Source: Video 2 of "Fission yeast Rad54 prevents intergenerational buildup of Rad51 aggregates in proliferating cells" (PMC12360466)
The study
The authors ask what the DNA translocase Rad54 does to the homologous recombination protein Rad51 in normally growing Schizosaccharomyces pombe. They delete or inactivate rad54 and follow Rad51 by immunostaining and by live imaging through the cell cycle.

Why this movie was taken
It is the mutant half of a pair (Video 1 is wild type) following Rad51 in proliferating cells, with analysis from septation to nuclear division. The cells lack rad54 (rad54∆), with no drug treatment stated. They make untagged Rad51 plus Rad51-mNeonGreen, shown here in greyscale (brighter means more tagged Rad51). The strain also appears to carry Rad52-mCherry, not evidently shown here. Single panel; cells are held in a microfluidic chamber on a spinning-disk confocal microscope; z-stacks were 11 slices, 0.5 µm apart. The white arrow marks the nucleus followed in the paper's figure. The printed clock runs from -40 to 300 min, apparently in 10 min steps; what time zero marks is not stated, possibly septation. Scale bar length not stated.

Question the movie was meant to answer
Where and when is Rad51 signal seen in growing cells without Rad54, and how does it change over time?

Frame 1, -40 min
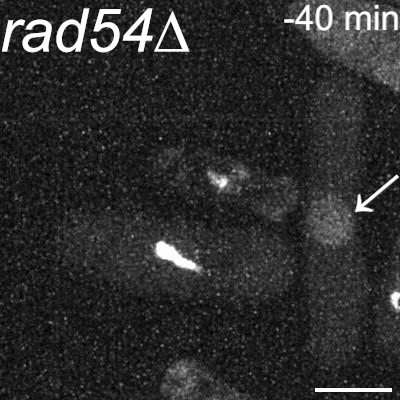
These are dividing fission yeast: rod-shaped cells that spend most of their cycle in G2 with one central nucleus, then divide it and build a septum across the middle. DNA replication normally overlaps with septation. When forks stall or break, Rad52 helps load Rad51 onto exposed single-stranded DNA, forming a filament that searches for matching sequence. From other work, Rad54 uses ATP to move along duplex DNA, promoting strand invasion and removing Rad51 from the DNA it occupies, so repair can finish. These cells lack Rad54, so the movie asks when Rad51 assembles without it, and whether it comes off again.

In the arrowed cell, Rad51 is in its unassembled state: Rad51-mNeonGreen fills the single mid-cell nucleus evenly above a faint cytoplasm, with no focus. If zero marks septation, this cell is probably in late G2, before mitosis.

Its neighbours differ. One holds a very intense Rad51 rod about as long as the arrowed nucleus is wide, and another a smaller, irregular cluster. With no drug treatment stated, these probably arise from spontaneous damage. The rod could be Rad51 filaments bundled on DNA or a self-assembly partly off it; the tag alone cannot distinguish these.

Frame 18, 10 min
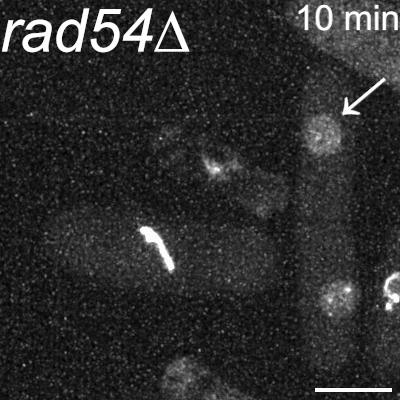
The arrowed cell goes through mitosis, and Rad51 then starts to assemble in its daughter nuclei. At -30 min the nucleus is still central but already dimmer and half again as long as wide, probably early anaphase. By -20 min there are two, which move apart until -10 min and then draw back slightly, as expected once the spindle disassembles. Diffuse nuclear Rad51 then brightens by nearly half in both daughters by 10 min; it also rises after division in the wild-type movie (Video 1), so this probably belongs to the cell cycle rather than to losing Rad54. By 10 min the unarrowed sister holds two or three small Rad51 foci, while the arrowed nucleus is only grainier. If zero marks septation, the foci coincide with expected S phase, so Rad51 is probably loading onto single-stranded DNA at troubled forks. Wild-type foci appear at 20-30 min, so what matters is whether these later clear.

The neighbour's Rad51 rod persists for all 50 min, bending into a hook and straightening again, so it is a flexible, long-lived filament or bundle. Its brief shortening at -20 min may be tilt. That cell does not divide its nucleus, and little diffuse nuclear Rad51 remains visible, perhaps because the rod has absorbed it. A filament in another neighbour, beside the sister nucleus, now curls into an arc.

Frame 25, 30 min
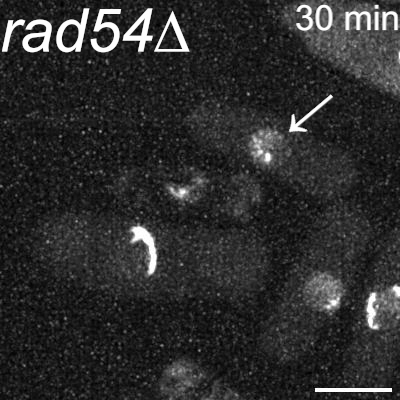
Both daughter nuclei are now building up Rad51 assemblies, and the daughter cells have separated. The arrowed nucleus gains a distinct focus at 20 min. By 30 min it holds a brighter, slightly elongated focus plus several smaller ones along the same side. In the sister, the scattered foci give way to one dominant spot and then a small cluster near the nuclear edge. Diffuse nuclear Rad51 remains in both, so only part of the pool has assembled.

Between 20 and 30 min the daughters swing apart at an angle, as the septum is cleaved. This fits zero marking septation and puts the cells near the end of S phase or in early G2. Rad51 is therefore accumulating as replication should be finishing, probably on gaps or stalled forks that are not yet repaired. Clustering could reflect foci merging or new loading; 10-min steps cannot separate these.

In the neighbour beside the sister, the filament now runs along one nuclear edge with another bright patch opposite, suggesting that long assemblies can follow the nuclear periphery. The large rod bends again without shedding Rad51 visibly.

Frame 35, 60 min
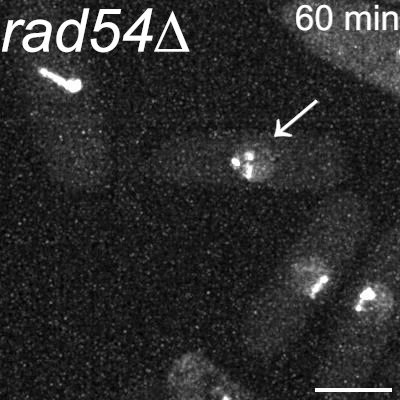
Rad51 is consolidating into fewer, brighter assemblies in both daughter nuclei rather than clearing. In the arrowed nucleus, the many small foci give way by 40 min to one short, two-lobed bar, then two separate bodies at 50 min and three clustered on one side at 60 min. The assemblies therefore keep rearranging, though merging, splitting and new loading cannot be told apart. The sister's edge focus brightens by 50 min and becomes a short, beaded rod at 60 min. If zero marks septation, both cells should now be in G2, with Rad51 outlasting bulk replication. That alone is not abnormal: in the wild-type movie (Video 1) the followed nucleus also holds about three bright foci at 60 min. What differs so far is shape, since the mutant nuclei form bars and a rod where the wild-type foci stay round.

In the neighbour beside the sister, Rad51 passes from an edge filament through a looped form to a compact clump, so filaments are not a fixed end state.

The large-rod cell and the mottled cell with the irregular cluster both leave their places between 50 and 60 min, probably carried by flow; a similar thick-ended rod appears elsewhere, but its identity is uncertain.

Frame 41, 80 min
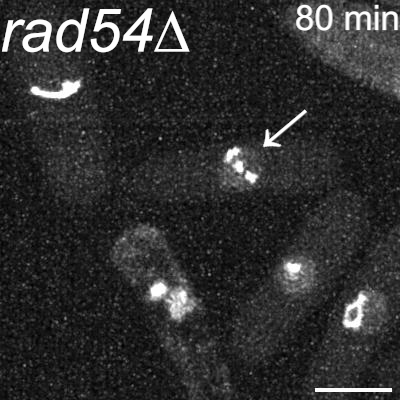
Rad51 stays assembled in both daughter nuclei, and what changes is how the assemblies fold. In the arrowed nucleus, the three bodies give way by 70 min to a hooked filament plus a separate short piece, then by 80 min to a chain of three segments reaching across the nucleus. These may be beads of one flexible structure or several neighbouring filaments. The sister's rod shortens and bends at 70 min, then becomes a compact spot at 80 min. This could be folding, end-on viewing or partial loss, so it is not clear evidence of removal.

The neighbour beside the sister favours folding: its compact clump reopens into a bent filament, then a closed loop at the nuclear edge, so compaction is reversible. Motion of the underlying chromatin probably drives some of this.

A cell previously cut off by the field edge moves into view, with an intense round Rad51 body against a grainy nucleus. It could lie at the nuclear edge or outside it.

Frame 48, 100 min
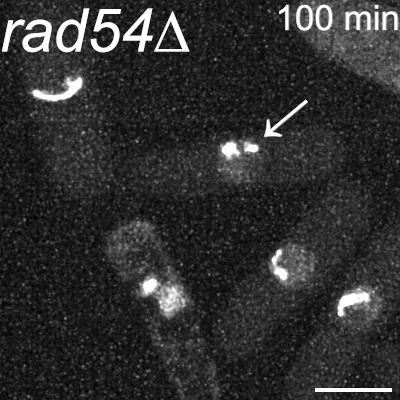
Rad51 in the sister nucleus reopens from its compact spot, so the compaction at 80 min was mostly folding or an end-on view, not removal. The spot becomes a short rod by 90 min, then a longer, thinner arc with one thick end, lying along the nuclear edge at 100 min. Some growth by new loading could add to this unfolding.

In the arrowed nucleus, the three-segment chain draws together by 90 min into a large cluster and a round body with a small piece between them. By 100 min two bright bodies sit along one nuclear edge. The neighbour's loop opens into a jagged, branched filament, then a thick bent bar, also near the edge.

This repeated edge position may mean that unrepaired DNA is held at the envelope; in other fission yeast work, arrested forks move to nuclear pores after Rad51 has loaded (PMC7648084). Long filaments may equally be pushed outward by confinement, and no envelope marker is shown. None of these assemblies clears, and this is where the mutant parts from the control: in the wild-type movie (Video 1) the followed nucleus loses its last foci between 80 and 90 min. The contrast fits stalled repair or poor Rad51 removal without Rad54.

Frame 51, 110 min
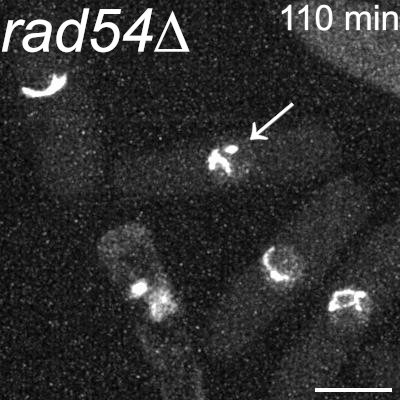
Rad51 is opening out in all three nuclei, so the thick bodies were probably folded or bundled thinner filaments. In the arrowed nucleus, the larger body becomes a forked filament with one arm reaching inward, while the smaller body stays separate. The neighbour's thick bar becomes a thin-walled closed loop with short projections, so the bar was probably that loop collapsed or seen side-on. The forks could be true junctions or filaments that cross. Assembled Rad51 also measures about a quarter brighter in the arrowed nucleus and slightly brighter in the sister, so some new loading may accompany the unfolding, although overlap hides signal in folded forms.

The sister's arc lengthens to follow nearly half the nuclear outline, keeping one thick end. Strand may be paying out from that end, or Rad51 may be adding. Such a close match to the nuclear curve suits a long filament confined by the envelope better than attachment at a single pore. The arrowed cell's inward arm could leave the envelope or run along its upper or lower face, which a projection cannot separate.

By contrast, the round body in the cell that drifted in stays compact. No nucleus clears its Rad51, so without Rad54 these assemblies change shape readily but persist.

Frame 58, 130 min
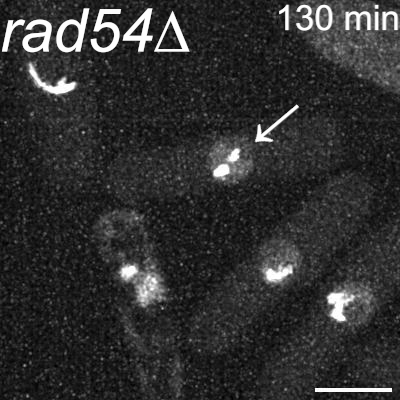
Rad51 opens out and then condenses again in all three nuclei, without clearing. In the arrowed nucleus, the forked filament and separate body come together as a C-shaped assembly at 120 min, then become two compact bodies by 130 min. The diffuse nuclear Rad51 around them looks clearer, but that could be release or simply less overlap with bright filaments.

In the sister, the edge arc becomes a three-armed figure at 120 min, with a bright node at the edge and one thin arm reaching inward, then a short, thick bar. The arm may have left the envelope, or may cross its upper or lower face; the node may be a hub joining several filaments or a crossing point. The neighbour's loop widens across its nucleus, then collapses into a branched clump.

Both daughters still have one nucleus 150 min after separate nuclei first appeared. That is not yet late: in the wild-type movie (Video 1), one nucleus divides after about this interval and two take longer. What is already different is Rad51, which has cleared from the followed wild-type nucleus but not here.

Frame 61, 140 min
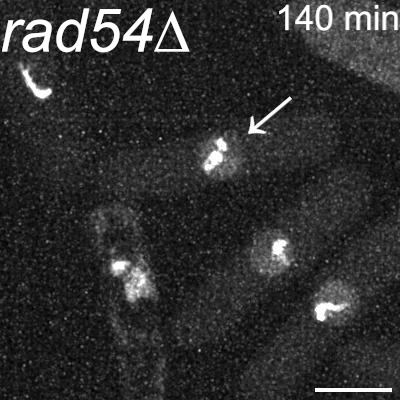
Rad51 keeps refolding in all three nuclei without leaving them, long after the expected end of S phase if zero marks septation. In the arrowed nucleus, the two bodies close up into an almost continuous chain, and the larger one lengthens and shows a small gap near one end, as a folded or looped filament would. They could be partly joined, or simply overlap in projection.

The sister's Rad51 appears to leave the nuclear edge: its thick bar contracts into a compact body further inside, with a dimmer tail running back toward the periphery. It may have moved inward, or the nucleus may have rolled so that a body still on the envelope now lies over or under the centre; only depth information would tell these apart. The neighbour changes differently, its branched clump opening into a thick-ended filament with one thin arm crossing much of the nucleus.

Neither daughter nucleus has divided, so the assemblies' fate at mitosis is still untested.

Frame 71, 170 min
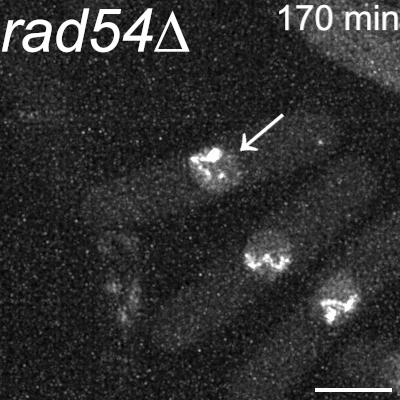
Rad51 is unfolding into thinner, beaded filaments in all three followed nuclei, again without clearing. In the arrowed nucleus, the chain separates into an angular body, a short rod and a small focus at 150 min. By 160 min it is a chain across the nucleus, and by 170 min a bright body with a bent, beaded arm and a lone focus. The sister's compact body opens into a beaded loop, condenses at the nuclear edge, then becomes a zigzag spanning the nucleus within 10 min. Its assembled Rad51 measures about a third brighter than at 140 min, so new loading may add to the unfolding. The neighbour's filament becomes wavy, then a thick, kinked, branched figure. The beads may be Rad51-dense patches, folds, or short filaments joined together.

Two other cells lose their signal. The thick-ended rod thins and disappears as its cell body leaves view, so it has moved out rather than disassembled. The drifted-in cell's round body and diffuse Rad51 fade together, so that mottled cell probably left the imaged depth or is failing.

Both daughters remain undivided 190 min after nuclear separation, about when the followed wild-type nucleus begins to divide (Video 1). The arrowed cell, however, is already about as long as its mother was at division, an early hint of delay.

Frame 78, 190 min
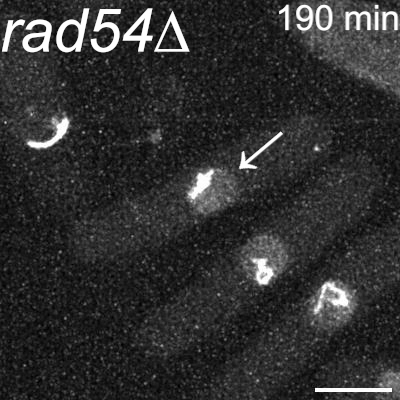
Rad51 in the arrowed nucleus draws together into one dominant assembly. By 180 min the bright body and beaded arm have given way to a thick bar along one nuclear edge, with the lone focus still separate. By 190 min the bar is shorter and tilted, and the focus is gone. It may have joined the bar, been hidden by it or disassembled, so at most one small site has cleared while most assembled Rad51 persists.

The sister's zigzag opens into a C-shaped filament by 180 min, then contracts to a small ring with a tail at the nuclear edge. The neighbour's branched figure straightens into a gently bent bar, then folds into a sharp hook with a loop. Such reversals suggest a flexible filament, probably moved by chromatin.

A cell at the field edge carries an intense Rad51 crescent that stays curved, perhaps against its envelope; it may be the earlier rod cell returning.

Both daughters remain undivided 210 min after nuclear separation. In the wild-type movie (Video 1) two of three nuclei have divided by this interval and the third has not, so the timing alone only begins to favour a delay.

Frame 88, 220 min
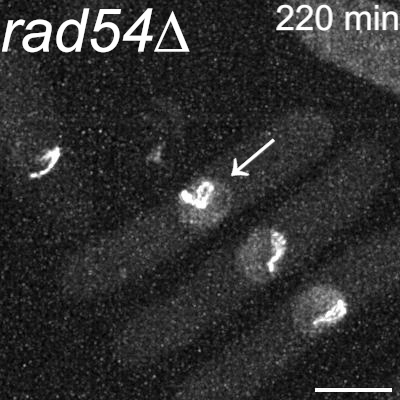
Rad51 alternates between single long filaments and folded bundles, and the neighbour shows the folding most clearly. Its hook opens into an inverted U by 200 min and an S-shaped filament crossing the nucleus by 210 min, then folds into a short bundle at the edge, with strands visible side by side and no gain in assembled Rad51. Thick assemblies can therefore form by a filament doubling back.

The arrowed nucleus differs: it goes from edge crescent to bar with a forked arm, then a thick body joined to a narrow loop, while its assembled Rad51 measures about 40% brighter at 220 than at 190 min. Folding alone would not add signal, so more Rad51 is probably loading, unless overlap hid some earlier. Its lost focus does not return, so it probably merged or disassembled. The sister's ring and tail open into one arch, then an angular bar on another side of the nucleus, so neither shape nor site is fixed; nuclear rotation may contribute.

Both daughters remain undivided 240 min after nuclear separation, when two of three wild-type nuclei have long divided (Video 1), and the arrowed cell is now about a fifth longer than its mother was at division. This suits a G2 delay in which Chk1, known to restrain mitosis after DNA damage, blocks division while growth continues, but Chk1 activity is not shown.

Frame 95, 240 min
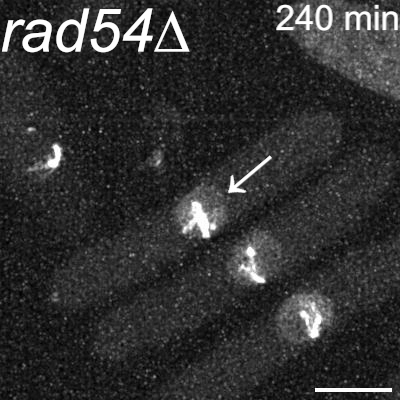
Rad51 is still refolding in each nucleus, and the nuclei are out of step. By 230 min the arrowed nucleus has packed its body and loop into one dense clump at the edge, while the neighbour's bundle has opened into a J-shaped filament around the nuclear rim. A shared focus shift or a common cell-cycle signal would not easily produce such opposite changes, so local chromatin and nuclear movement probably drives them.

By 240 min the arrowed clump has stretched into a thick bar with a thinner side arm and a small focus beside it. That focus could have been hidden in the clump or be a new loading site. The sister's bar becomes an edge crescent, then a bright body linked by a thin strand to a branched piece. The neighbour's filament now forms a V meeting at a node, either a hinge in one filament or two filaments joined.

Neither daughter has divided 260 min after nuclear separation, and the arrowed cell appears slightly longer, consistent with growth during a G2 delay.

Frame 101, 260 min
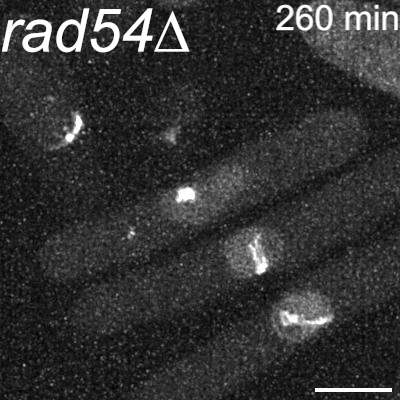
The arrowed cell is now entering nuclear division with Rad51 still assembled. At 250 min its nucleus is round and holds an angular, two-part Rad51 figure. By 260 min the diffuse nuclear Rad51 stretches along the cell axis to nearly twice its width, as expected for a closed mitosis in early anaphase, when the spindle elongates inside an intact envelope. The assembly has packed into one bright clump, all in one half of the elongating nucleus. Its area falls to less than half within 10 min, smaller than at any time since 50 min and about half the dense clump of 230 min, so this packing goes beyond the earlier folding; chromosome condensation may drive it.

So Rad51 clearance is not strictly required for mitotic entry, about 280 min after the nuclei separated, when one wild-type nucleus took about 150 min and the followed one about 190 (Video 1). The cell is also about a third longer than its own mother was at division, as a growing but delayed cell would be. Checkpoint restraint may have lapsed, or the remaining Rad51 may no longer mark damage. If the clump holds the chromosomes together, it could hinder segregation; otherwise one daughter may inherit it.

The sister stays in interphase, its Rad51 going from a C to a rod splayed into two strands, so the delay differs between sisters. The neighbour's filament loops, then straightens across its round nucleus.

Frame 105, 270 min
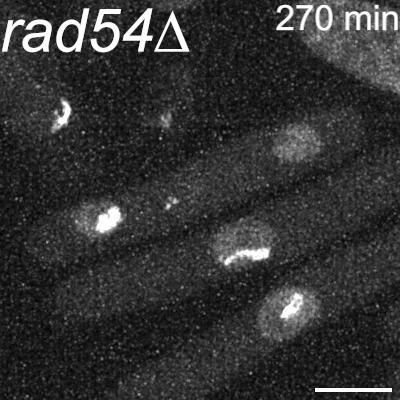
The arrowed cell has finished separating its nuclei, and one daughter has inherited essentially all the visible assembled Rad51. The far nucleus is round and evenly filled with diffuse Rad51, without a focus; the other carries the whole bright clump, now a two-lobed bar. Its location in one half of the elongating nucleus at 260 min anticipated this outcome. Assembled Rad51 therefore survives mitosis, and one daughter loses it by unequal partitioning rather than by repair.

The clump sits on the side of its nucleus facing the other daughter. In fission yeast anaphase, centromeres lead at the spindle poles and chromosome arms trail, so it may be bound to arm DNA or simply dragged behind. No Rad51 thread links the nuclei. The faint specks between them are weak evidence for trailing DNA, because similar ones lay outside the nucleus at 260 min.

The unarrowed sister remains undivided 290 min after nuclear separation, its Rad51 now a bar along the nuclear edge. The neighbour's filament folds into a short bundle.

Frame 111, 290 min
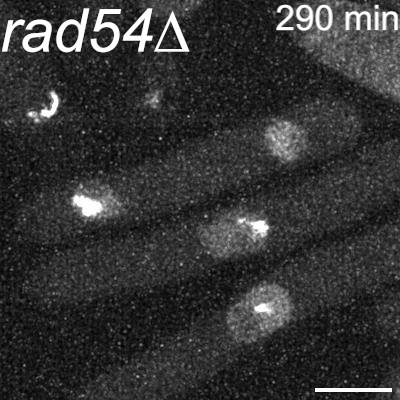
The Rad51 clump has survived nuclear separation and still remains in only one of the arrowed cell's nuclei, with its total signal unchanged since 270 min. By 280 min it has moved from the side facing the other nucleus to the side facing the cell tip, unfolding into a bent bar, then repacks there by 290 min. Its trailing position was therefore temporary; nuclear rotation or chromatin relaxing after anaphase could explain the switch. The nuclei have drawn slightly back toward each other, as after the first mitosis, so spindle elongation has ended. The specks between them dwindle to one, then none, further weakening the case for trailing DNA. The other nucleus has no distinct focus, only brighter, grainier diffuse Rad51, as both daughters showed after the first division.

The sister remains undivided 310 min after nuclear separation, but its nucleus is now over one and a half times as long as wide, perhaps the start of mitosis. Its edge bar folds into a compact body with a thin arm on another side of the nucleus. The neighbour's bundle shrinks to a short internal rod with about half its 270 min signal, while its diffuse nuclear Rad51 stays level. Partial loss is possible, but earlier compact forms reopened, so folding, end-on viewing or packing ahead of division remain at least as likely.

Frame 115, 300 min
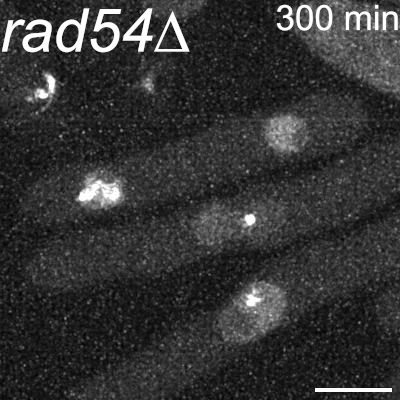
The sister now appears to be dividing its nucleus as well, with Rad51 still assembled. Its diffuse nuclear Rad51 has stretched along the cell axis to twice its width, with two faint lobes, and the body and thin arm have packed into one round spot between them, less than half their area 10 min earlier. This repeats what the arrowed cell did at 260 min, so packing probably accompanies chromosome condensation. The sister reaches this stage about 40 min later; as the movie ends here, whether one daughter inherits the spot is unknown.

In the arrowed cell, the inherited clump opens within 10 min into an arch across its nucleus, with several fine strands visible in one half. So the clump was a bundle that survived mitosis and loosened afterwards. Its signal also rises by about 40%, to the highest level seen in this lineage; some of that is unfolding, but new loading is plausible because this is about 30 min after separation, when foci first appeared in the previous cycle. The other nucleus still lacks a focus.

The neighbour's rod becomes a small branched cluster nearer the edge, still at about half its 270 min signal, so it has shrunk but not cleared. Without Rad54, Rad51 assembled around replication, remodelled for hours and reached the next division, whereas in the wild-type movie (Video 1) the followed nucleus had cleared its foci by 90 min.

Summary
In fission yeast, Rad51 loads onto single-stranded DNA and searches for matching sequence; from other work, Rad54 helps complete strand exchange and removes Rad51 from duplex DNA (PMC13659241). Here, without Rad54, Rad51 assembles but rarely clears. At -40 min the arrowed nucleus holds only diffuse Rad51. It divides by -20 min, and foci appear in the sister by 10 min and in the arrowed nucleus by 20 min, around expected S phase if zero marks septation. By 40–60 min they consolidate into bars and clusters. From 70 to 250 min these fold, open and change position, probably driven by chromatin, while their total signal roughly doubles and the cells keep growing undivided. The arrowed nucleus elongates at 260 min with its Rad51 packed to less than half its area, and by 270 min only one daughter nucleus has it. There it opens into a brighter arch by 300 min, when the sister appears to begin dividing with a compact Rad51 spot.

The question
The movie answers the question clearly for the followed pair and partly for the genotype. Assembled Rad51 is nuclear, appears 10–20 min after clock zero, grows into filaments or bundles (60–250 min), and persists into nuclear division (260, 270 and 300 min). Wild-type Video 1 supplies the contrast: foci also appear at 20–30 min and are still bright at 60 min, but stay round and are gone from the followed nucleus by 90 min. So onset looks normal, and failure to clear is what differs, in the few cells shown. The arrowed cell's lone focus disappears at 190 min, but may have merged; a neighbour's assembly halves by 290 min without diffuse Rad51 rising. Other cells already hold assemblies at -40 min, so their onset is unknown. S phase is inferred, and tagged Rad51 cannot distinguish DNA-bound filaments from self-assembly, single-stranded from duplex DNA, or prove failed repair.

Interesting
1. One daughter nucleus receives all visible assembled Rad51 (260–300 min). Unequal inheritance could spare one daughter unrepaired DNA. The event is clear, but it is one division; generality is unknown. Lineage tracking with a chromosome marker would test bias and daughter survival. The focus-free nucleus needs following longer, because first-cycle foci took 30–40 min to appear.

2. Rad51 assemblies fold reversibly, and pack most tightly at division. The sister's spot reopens (80–100 min) and the neighbour's filament doubles back (210–220 min); at anaphase both the arrowed and sister assemblies shrink to less than half their area in 10 min (260 and 300 min), and the arrowed one re-expands afterwards. I am confident of the reshaping, less so of its cause, because bright bodies are clipped and overlap in projection. Faster 3D imaging with DNA and envelope markers, plus photobleaching, could separate folding from loading and edge from interior; blocking condensin could test whether condensation packs Rad51.

3. Division comes late and out of step: about 280 min after nuclear separation in the arrowed cell and 320 min in its sister, against about 150 and 190 min for two nuclei in wild-type Video 1 and more than 200 min for a third. The arrowed cell is also about a third longer than its mother was at division. This could mean a checkpoint delay that lapses, or Rad51 no longer signalling damage; in budding yeast lacking both Srs2 and Rad54, cells arrest and then escape with Rad51 still on chromatin (PMC10216663). Confidence is fairly good for the delay, low for its cause. Deleting chk1 and imaging Rad52 and a Chk1 activity reporter would test it.

